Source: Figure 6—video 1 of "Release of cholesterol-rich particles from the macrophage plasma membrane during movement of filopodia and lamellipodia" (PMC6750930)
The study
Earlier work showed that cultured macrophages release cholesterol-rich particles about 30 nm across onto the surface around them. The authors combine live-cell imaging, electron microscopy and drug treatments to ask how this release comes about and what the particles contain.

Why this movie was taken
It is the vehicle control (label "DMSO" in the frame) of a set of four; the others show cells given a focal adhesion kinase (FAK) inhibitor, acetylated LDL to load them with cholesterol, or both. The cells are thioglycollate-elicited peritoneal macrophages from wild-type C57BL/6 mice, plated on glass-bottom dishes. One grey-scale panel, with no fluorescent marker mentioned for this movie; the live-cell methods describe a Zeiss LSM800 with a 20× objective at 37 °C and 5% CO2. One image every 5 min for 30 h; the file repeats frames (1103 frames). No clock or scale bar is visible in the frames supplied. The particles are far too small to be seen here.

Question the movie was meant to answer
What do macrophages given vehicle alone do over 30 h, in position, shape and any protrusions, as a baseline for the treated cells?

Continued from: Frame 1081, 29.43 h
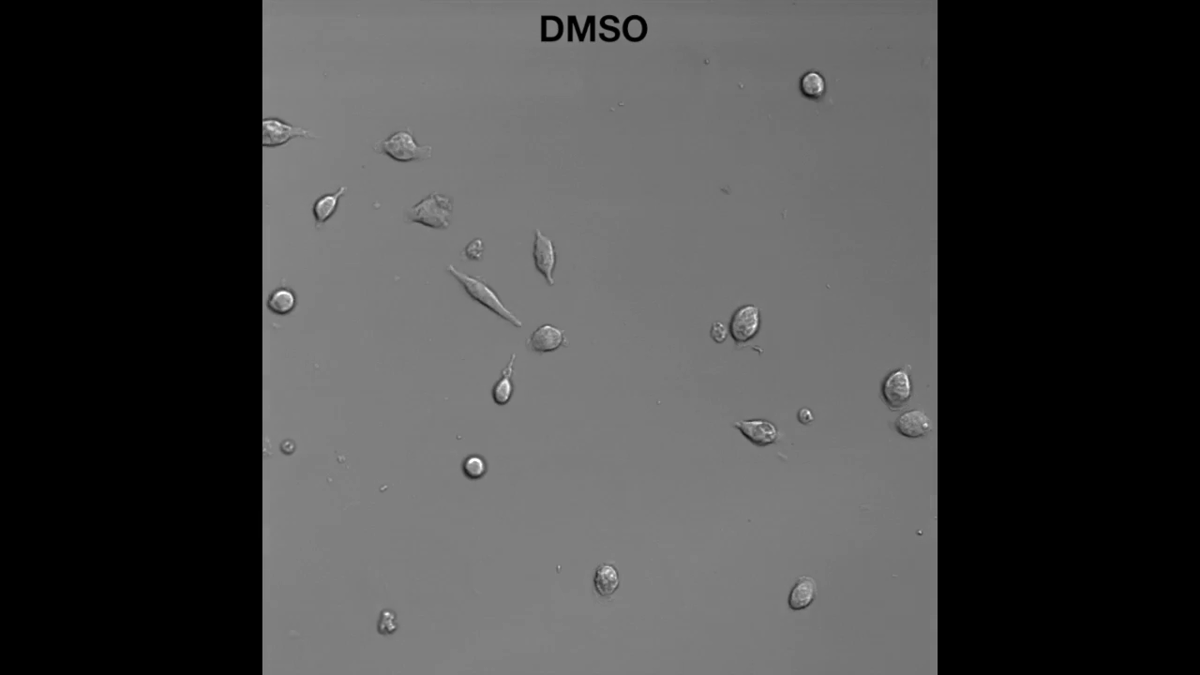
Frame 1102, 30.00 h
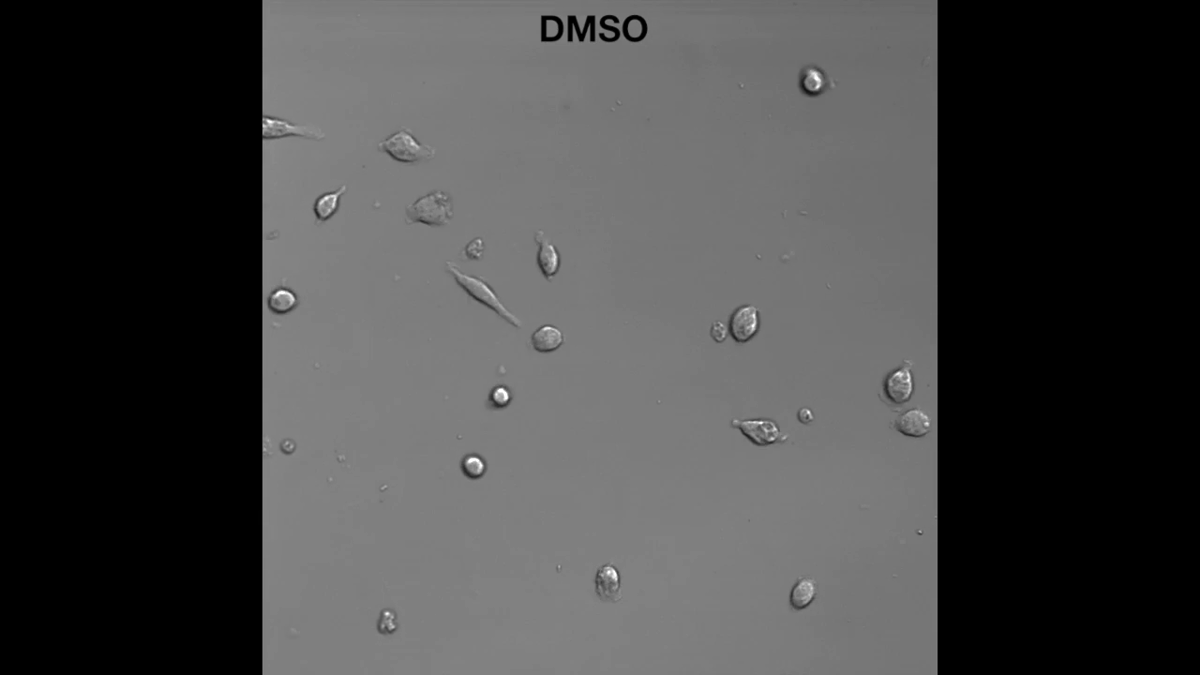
The shuttling macrophage below the band cell loses its long-held second attachment. Its upper stalk is thin and beaded at about 29.5 h and gone by 29.62 h. A short lobe pushes out on that side at about 29.7 h and is withdrawn again by 29.84 h, and the cell ends as a tall, bright ball. Contraction has probably exceeded adhesion strength. It does not visibly fragment, so death isn't indicated, though the movie ends before recovery can be tested. A faint speck appears above it at 29.89 h but is gone in the last image, so passing debris is likelier than material left on retraction.

The small spindle cell above the band cell withdraws its upper process, then regrows a blunt one there while its lower tip shortens. The granular migrant's body edges farther out of the field, but its trailing process is not simply a held tail: from 29.56 h it grows a small ruffled lobe, broadens and lengthens, then narrows again by 30.00 h. Actin is probably pushing out there once more, so its polarity is again contested. The slender fragment beyond the horizontal cell disappears, supporting drifting debris.

The vehicle baseline is therefore rapid protrusion and retraction, occasional migration and some deaths.

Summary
Macrophages on glass push out actin-driven protrusions, hold the surface by integrin adhesions and pull back by actomyosin contraction (known from other work; no molecule is labelled here). Edges were remade between 5-minute images, yet most cells stayed near where they began. By 0.90 h one long cell had advanced about half its body length, but it drew back more than half of that by about 4.2 h, then stayed and became compact. The waisted cell below the band cell stayed put while its bulk swung between two ends about twenty times between 5 and 14 h, only three times from 14 to 23.3 h, and not at all afterward; by 29.62 h it had lost its upper stalk, and it ended as a tall ball. In the upper cluster, cells spread and rounded reversibly. One slid early while still little spread, spread by 12.10 h, moved into a long process by 25.67 h and left the field soon after 26 h. A similar cell, probably the same one, entered near 28 h and reversed near 29 h. Small cells collapsed at about 1.4 h (probable death), 4.1 h and 5.5 h, and the lower elongated cell died at about 21 h; the last three blebbed or fragmented, which fits apoptosis.

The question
Partly answered. Under vehicle alone, position is mostly stable: comparing 0.00 and 30.00 h, most cells lie within about a body length of their start, with few real migrants, and early travel can be undone. Shape is changeable and reversible (3.11, 12.10, 25.67 h), though several elongated cells end more compact. Protrusions are usually brief lobes, ruffles or tapered processes, extended and withdrawn within minutes to hours, while some tips hold for many hours. These are usable baseline features. The movie cannot show FAK dependence, cholesterol effects or particle release; a strand beside the isolated round cell, present from about 3 h to at least 27 h, may be cell-derived, but attached debris can't be excluded. One field, and cells leaving view, prevent firm rates.

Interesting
1. *Shuttling without travel, which then fades.* The waisted cell's bulk crossed between two held ends, often within 5 to 20 minutes, for many hours, then parked at one end before that cell lost the other attachment. This could be cortical contraction unable to break balanced adhesions, with one side slowly losing out. The motion and its decline are clear, the mechanism a guess. Test with faster imaging of labelled myosin II and paxillin, plus blebbistatin.

2. *Uncleared dead cells beside phagocytes.* Remnants persist to 30.00 h; one, probably dead since about 1.4 h, sits almost touching the long macrophage. Missing eat-me signals, absent bridging proteins or low phagocytic activity could explain it. Persistence is clear; death of that cell is probable. Test with annexin V, a caspase reporter and pH-sensitive labelled apoptotic cells, with and without serum.

3. *Slow reach, fast body slide.* The upper-cluster migrant extended a process over hours, then its body slid about its own length along it from 25.2 h within half an hour, before its tail let go near 26.2 h. Rear adhesion may gate full travel. I am moderately sure, from one cell. Test with traction force microscopy, adhesion markers and FAK inhibition.

